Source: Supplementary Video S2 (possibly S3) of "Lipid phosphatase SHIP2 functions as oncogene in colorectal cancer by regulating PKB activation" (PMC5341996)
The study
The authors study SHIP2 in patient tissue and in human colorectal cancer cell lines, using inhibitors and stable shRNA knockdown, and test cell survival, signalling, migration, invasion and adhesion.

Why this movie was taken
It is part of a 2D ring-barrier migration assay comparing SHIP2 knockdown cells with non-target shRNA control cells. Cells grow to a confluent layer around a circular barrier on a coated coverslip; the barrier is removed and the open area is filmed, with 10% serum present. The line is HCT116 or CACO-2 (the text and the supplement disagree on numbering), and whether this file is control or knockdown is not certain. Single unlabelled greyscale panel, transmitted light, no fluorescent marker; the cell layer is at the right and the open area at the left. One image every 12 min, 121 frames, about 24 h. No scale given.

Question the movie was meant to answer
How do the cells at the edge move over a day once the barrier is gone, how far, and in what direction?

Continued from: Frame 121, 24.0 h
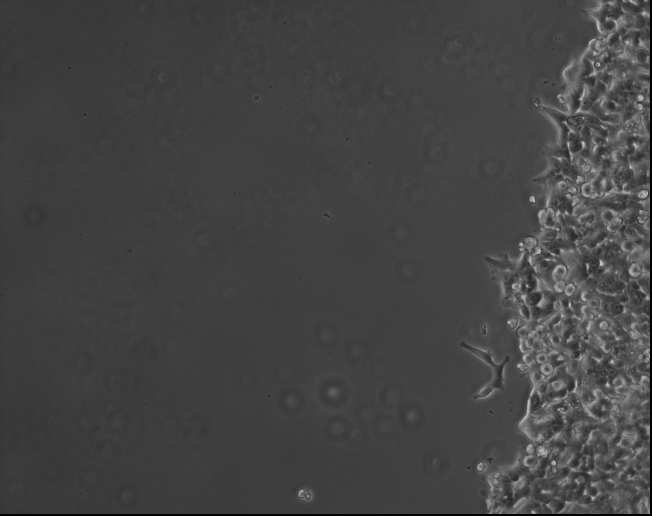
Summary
An epithelial cancer sheet can fill free ground by cell spreading, traction at its edge and division behind it; here all three probably contribute, but slowly. Until about 6 h border cells switch between flat and rounded shapes with little net gain. From about 6.5 to 10 h they respread, divide and close gaps, so the ragged margin becomes more continuous and the mean edge gains fastest. It then creeps outward at a nearly steady, slower pace to the end, slowest around 17-19 h. Patches round up repeatedly, as at 9.6, 14.6 and 20 h, without clearly setting the whole edge back. Much of this rounding reverses, while some is mitotic; cleaved pairs appear at 6.0, 15.0, 15.8, 19.2, 23.4 and 24.0 h. One isolated cell polarises by 5 h, then stretches between competing arms; its tail breaks and re-forms around 8.6-9.0 h. A neighbour leaves the sheet beside it at 17-18 h, the isolated cell divides at 19.2 h, and the three then merge visually. Their group releases its rear at 23.0 h, yet remains just ahead of the border. Proliferation probably feeds the expansion, but its share is unmeasured.

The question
The movie partly answers it. After allowing for field drift, the border moves outward, roughly perpendicular to itself, by about three round-cell diameters in 24 h (about two to four along most of the margin). About two-thirds of this comes after 10 h. Most of the open area stays empty. Movement is mainly collective and uneven. The isolated cell's group ends with its leading tip about five diameters ahead of where the cell's tip began, partly by stretching, while its body gains fewer and hardly outpaces the sheet. Drifting round cells do not count. Of the paper's other three movies, only one shows a similarly loose sheet rich in round cells, so it is probably the same line; its border advances about one and a half times as far in 24 h, while the remaining two show smoother, flatter sheets. The difference would fit slower knockdown cells here, but it is one unlabelled pair. Without a scale, a confirmed genotype or cell line, or replicates, the movie gives no absolute speed and no proven effect of SHIP2. Serum also leaves migration and proliferation mixed.

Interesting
1. Border cells round and respread in patches. This could mean unstable adhesion or local contractile pulses; after forced detachment, partial loss of adhesion is itself enough to trigger contractile rounding in non-dividing cells (PMC10165398). I am confident of the reversibility, but not the cause; some rounding is mitotic. Imaging paxillin, myosin and a cell-cycle reporter, with and without ROCK inhibition, would separate these.

2. The isolated cell repeatedly forms opposed fronts and barely moves when its tail breaks; its later group also barely moves after losing its rear tail. Polarity may therefore limit migration as much as rear release. I am fairly sure of the shapes, not the mechanism. PI(3,4,5)P3 and PI(3,4)P2 sensors, with SHIP2 knockdown and rescue, could test whether lipid patterning sets the number of fronts.

3. The layer changes from broad, flat cells to a tighter mosaic while the edge advances slowly. Division may exceed what the edge can convert into advance. I am moderately sure of the crowding, but its cause is a guess. Nuclear tracking with a division block, plus traction microscopy, would test it.

